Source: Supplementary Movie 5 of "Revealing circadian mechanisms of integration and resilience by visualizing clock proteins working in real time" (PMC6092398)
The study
The authors use high-speed atomic force microscopy (HS-AFM) to watch purified circadian clock proteins from the cyanobacterium Synechococcus elongatus in solution. KaiC forms hexamers, hydrolyses ATP slowly and phosphorylates and dephosphorylates itself; its partner KaiA can act on it.

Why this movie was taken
It is part of the description of KaiC alone, before adding KaiA. Wild-type KaiC sits on bare mica, which leaves its N-terminal (CI) side facing the probe, in buffer with 2 mM Mg-ATP and no KaiA. There are no cells and no fluorescent markers: the image is surface topography scanned by a tip, and in such images brighter colour normally means higher (no height scale is given). Single panel, close-up of one hexamer with parts of neighbours at the edges. Imaged at 2 frames per second at 25-28 °C; a clock in seconds is printed. The movie opens with a dark title card carrying a scale bar whose label is hard to read. Playback repeats frames.

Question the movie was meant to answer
Does the shape or subunit arrangement of a KaiC hexamer, seen from the CI side, change over seconds when ATP is present?

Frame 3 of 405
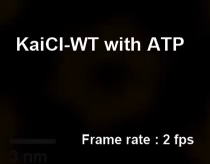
KaiC is the central protein of the cyanobacterial clock. Six subunits, each with a CI and a CII domain, assemble into two stacked rings around a central channel, with ATP bound at the interfaces between subunits. From other work, CI hydrolyses ATP very slowly, roughly 15 per subunit per day for KaiC as a whole, and its ring later captures KaiB. CII adds and removes phosphates at Ser431 and Thr432, and KaiA promotes phosphorylation by acting on the CII C-terminal tails. Here KaiC is alone with Mg-ATP and lies with CII toward the mica, so the tip feels the CI ring.

The experiment asks whether that ring holds its shape and subunit arrangement over seconds. A hexamer should hydrolyse ATP only about once in many minutes, so faster changes would more likely be thermal flexing, or pushing by the tip, than steps of catalysis.

For now the hexamer is barely visible behind the title card, as a faint ring around a lower centre, with traces of neighbours at the edges. This fits an assembled ring with its central channel, but individual subunits cannot be told apart, and a single dim frame says nothing yet about motion or phosphorylation state.

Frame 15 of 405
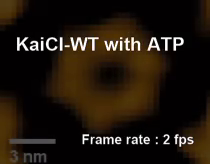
The KaiC hexamer shows no change of shape here. It only becomes visible as the picture fades in behind the title, so the brightening is not a rise in height. What emerges is an intact CI ring around a low centre, with an angular, roughly six-cornered outline, the corners probably marking individual subunits. By the 3 nm bar the visible ring is roughly 8 nm across, less than the 10 nm or so known for KaiC (PMC3161067). A tip of finite width should make it look wider, so the lower flanks are probably cut off by the dark end of the height display, leaving only the upper part of the CI ring in view.

ATP bound between neighbouring subunits is known to hold the hexamer together, so a closed ring is what 2 mM Mg-ATP should favour. The low centre fits the mouth of the channel, but the tip probably cannot reach far inside. The corners are unevenly distinct, which could reflect subunit flexibility, slight tilt on the mica or how the tip meets each edge; one view cannot separate these. Neighbouring molecules surround the ring and may limit its drifting or turning.

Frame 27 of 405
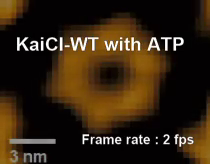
The KaiC hexamer still shows no structural change. The ring, its channel mouth and the neighbouring molecules keep their places and shapes while the picture brightens, so the channel has not opened or deepened. This is probably a single scan fading in, so the constancy is not yet evidence that the ring is stable over seconds.

The clearer view strengthens the earlier reading of the corners. Six can now be counted around the closed ring, as expected if each marks one CI domain, with no sign of a missing subunit. The spacing is uneven, though, and one gap between neighbouring corners is indented more deeply than the others. KaiC's CI ring is close to sixfold symmetric in crystal structures, so this unevenness could be a momentary displacement of flexible subunits, or simply tilt, tip shape or coarse sampling. If it is subunit motion, the pattern should shift among positions in later scans; a fixed pattern would favour tilt or tip shape.

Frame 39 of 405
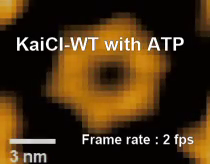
The KaiC hexamer has not visibly changed. The six corners, the deeper indentation between two of them, the channel mouth and the neighbouring molecules all stay in place as the picture brightens. Thermal motion would be expected to alter at least some fine detail between independent scans, so this is almost certainly still one scan fading in, and it cannot yet separate subunit flexing from tilt or tip shape.

The fuller contrast does show that the CI domains form a continuous raised rim, with no break where a subunit interface might have opened. The surface falls in steps toward the channel, as expected if a tip of finite width rides down the inner walls, so the depth and width of the pore cannot be read directly. The sampling steps are about 0.4 nm, so sideways subunit shifts smaller than that would be hard to see in later scans. Up-and-down shifts are not limited by this step, but with no height scale they can only be judged relative to the rest of the ring.

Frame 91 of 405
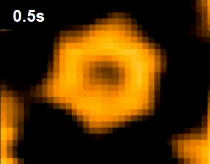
The KaiC hexamer stays assembled through the first independent rescan, half a second later, while the height pattern of its CI face changes. The CI ring remains closed with its six-cornered outline and no subunit lost, which supports interfaces that hold together in ATP. The start of the clock confirms that the earlier stillness was one scan fading in.

The whole rim reads higher, most on its right-hand and upper-right side, and the channel mouth reads much shallower, which is the largest change. CI domains flexing inward or upward could do this, but so could the tip tracking the surface less deeply, since rim and pore brightened together. The neighbours do not settle it: those on the right read somewhat higher, the left one slightly lower. The corner facing the left neighbour reaches further, with a faint bridge between the molecules, but the ring and both lower neighbours have also shifted together toward that side by a fraction of a nanometre, so much of this is lateral scan jitter. Hydrolysis is far too slow to expect within this interval. The deep indentation at the lower left persists, giving slight support to tilt or tip shape as its cause. Only a later return of the deep pore would show whether this is reversible.

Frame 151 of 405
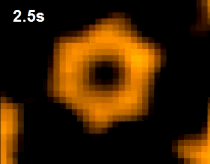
The KaiC hexamer stays closed and six-cornered through four more rescans, without detectable rotation or subunit loss, while the heights of its CI face fluctuate. The deep channel mouth returns by 1 s and is deepest at 2.5 s, so the shallow reading at 0.5 s was reversible, not a lasting closure.

At 2 s the top and right of the rim read higher while the lower left hardly changes and the pore stays fairly deep; by 2.5 s the whole rim is lower. A uniform height offset cannot explain that uneven rise, leaving CI flexing, rocking of the hexamer on mica or uneven tip tracking. The upper-right corner is repeatedly among the highest, favouring some fixed tilt.

The corner facing the left-hand neighbour has drawn in by a step or two of sampling. The bridge there faded, returned faintly at 2 s and nearly vanished again, so it is at most a fleeting contact, perhaps tip lag. Such reversals within seconds fit thermal or tip-driven motion better than ATP turnover.

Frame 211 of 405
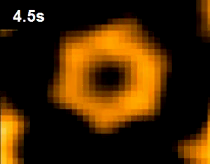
The KaiC hexamer keeps its closed, six-cornered CI ring through four more rescans, with no lost subunit or clear rotation, while its surface heights keep fluctuating reversibly. At 3 s the rim rises and the channel mouth becomes shallow. The neighbouring hexamers also read higher in that scan, so much of this is probably a shared change in tip tracking or height offset. By 4.5 s the rim is lower and the pore deep again.

Some changes are local: at 3.5 s the pore floor is lopsided, deeper on the right, and the highest part of the rim moves among the top and right-hand subunits. The earlier emphasis on the upper-right corner was therefore too specific. A broad tilt with small CI movements or tip noise fits better. The bridge to the left neighbour returns at 3 and 4 s, when the rim reads high, suggesting a tip or threshold effect rather than binding. The slight rightward shift by 4.5 s is shared by the neighbours, so it is scan drift.

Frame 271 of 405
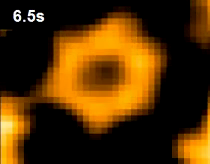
KaiC keeps its six CI domains in a closed ring through four more rescans, while their relative heights fluctuate. The top of the rim rises at 5 s and stays high at 5.5 s while the lower-left side sinks. The right side, crossed by the same scan lines, holds its height, so an offset of whole lines cannot explain the sinking. Rocking on mica can, and so can a drop of one or two CI domains.

At 6 s the top peaks, then drops within one scan. The peak is concentrated on the top of the ring more than a simple tilt would give, which would suit a brief rise of a CI domain there. However, the upper-right neighbour, lying beside the top of the ring, also reads unusually high in that scan, while the left neighbour does not, so a tracking change limited to those lines remains a real alternative.

By 6.5 s the pore is shallow although the rim is not unusually high. Both lower neighbours read higher in this scan, so shallower tip tracking may contribute. The bridge to the left neighbour appears at 5.5 s beside a lowered rim, so it does not depend on a high rim. At 6.5 s it is a narrow straight strip, more like tip lag than protein contact. Nothing here indicates an ATP-driven step.

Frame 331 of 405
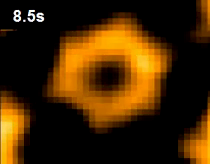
KaiC keeps all six CI domains in a closed ring through four more rescans, again without subunit loss or clear rotation, while its height pattern continues to fluctuate. The shallow pore of 6.5 s is deep again by 7 s. At 7.5 s the whole rim rises, most at the top, and faint bridges appear toward both the left and upper-right neighbours. The lower-right neighbour also reads higher, so part of this rise is probably shared tip tracking or offset.

The next second is less uniform. The top stays high at 8 s as the bottom sinks. By 8.5 s the top has fallen too, the upper-right and right-hand side is highest, and the lower-left side is the lowest it has been. In both scans the high and low sides face each other across the ring, with a fairly smooth slope between them, which is what a rigid hexamer rocking on mica would give as its tilt direction turns slightly. Separate movement of neighbouring CI domains is therefore not needed, though it is not excluded, and uneven tracking remains possible. The high side moves by only about one subunit position in this interval, far too little to show coordinated, ATP-driven stepping.

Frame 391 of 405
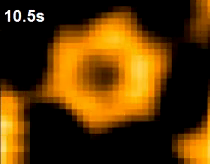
KaiC keeps its six CI domains in a closed ring through four more rescans, completing about 10 s with no subunit loss or clear rotation, while the high part of the rim moves to a new side. The sagging lower rim recovers by 9 s, the right-hand domain stands highest at 9.5 s, and at 10 s an arc from right to bottom peaks before its lower part drops within one scan. The pattern at 10 s is again close to a smooth slope across the ring, now rising toward the lower right, so the broad tilt is not fixed and the hexamer probably rocks. The lower-right neighbour also reads higher at 10 s, so some of the rise is probably tip tracking. At 10.5 s the excess height is confined more to the right-hand side than a simple tilt predicts, so a local rise of a CI domain is possible there.

The high region seems to travel around the ring, but it retreats by 10.5 s and the corners stay put, so this is neither rotation nor evidence of sequential ATP hydrolysis. The left corner's blunt projection at 9 s lasts one scan. The pore becomes shallow again at 10.5 s, and the strip to the left neighbour returns at 10 and 10.5 s, still more like tip lag than binding.

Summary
KaiC's six subunits form two stacked rings, each with ATP at the subunit interfaces. Here the CI ring faces the tip, without KaiA. Its CI domains appear as six corners around a central channel mouth. The opposite (CII) face, recorded in Supplementary Movie 6, looks like a dome with no open channel mouth, so the two faces are distinct. From other work, KaiC hydrolyses about 14 ATP per subunit per day (PMC6712028), or one per hexamer in a quarter of an hour, so half-second changes more likely reflect thermal flexing, rocking on mica or the tip.

After the first scan faded in, the ring stayed closed through about 10.5 s, with no subunit lost and no clear rotation: the corners kept their directions to within a few degrees. Its height pattern kept changing. The channel mouth was shallow at 0.5 s, deep at 2.5 s, shallow around 3 s, deep at 4.5 s, shallow at 6.5 s, deep at 7 s and shallow again at 10.5 s. The top of the rim stood highest at 2, 6 and 7.5 s. At 8 s it stood high while the bottom sank, and by 10 s the right-to-bottom arc was highest, before its lower part fell at 10.5 s. Some rises were shared with neighbouring hexamers, so part is probably tip tracking.

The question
Partly answered. The subunit arrangement does not visibly change with ATP: the same closed, six-cornered ring appears in the opening scan (frame 27) and at 2.5, 6.5 and 10.5 s (frames 151, 271, 391). A turn by exactly one subunit between scans would be hard to see in a sixfold ring. The apparent shape does fluctuate, mainly in rim height and channel depth, and reverses within seconds. Several of the largest changes, at 2, 8, 8.5 and 10 s, are close to a smooth slope across the ring, so rocking of a rigid hexamer could explain them. The extra height at the top at 6 s and on the right at 10.5 s is more local and is the best hint of CI movement, but the neighbour beside the top was also raised at 6 s. Sampling of about 0.4 nm would hide smaller sideways shifts. HS-AFM can show large rearrangements on this timescale: ClpB rings in ATP turn into spirals and half-spirals within seconds (PMC5984625), and KaiC does nothing like that here. With one hexamer and no ATP-free or ADP comparison here, the movie cannot show that ATP causes either the stability or the fluctuations.

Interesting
The gap at the lower left is the most indented in most scans, but on average by less than one sampling step, and not at 9.5 s. One CI interface might differ, perhaps in its bound nucleotide, but tip shape or tilt is more likely. Confidence is low. A notch that points the same way in every hexamer would implicate the tip; one that points different ways in different hexamers would point to the protein.

The channel floor and the rim tend to rise together, and the floor also rises with the lower-right neighbour, so much of the apparent shallowing may come from how deeply the tip tracks. The floor can still differ without a matching rim change: at 6.5 s it is shallow under an ordinary rim, at 4 s deep inside a higher one. Flexible segments at the channel mouth might contribute. The change is clear, its cause is not. Varying tip force and trimming the N-terminal segments would test this.

CI rings of phosphorylation-site mutants look different in the companion movies. The AA hexamer (Supplementary Movie 7) keeps a clean six-cornered outline over its first 16 s, while the DE hexamer (Supplementary Movie 11) is ragged, with projections that come and go. These are single molecules scanned more slowly, at 1 fps, with nearby material, so a link between CII phosphorylation and CI flexibility is only suggested. Longer, faster recordings of many hexamers, with ADP, a CI hydrolysis mutant and a rigid ring-shaped control, could separate flexing from rocking and from ATP turnover.

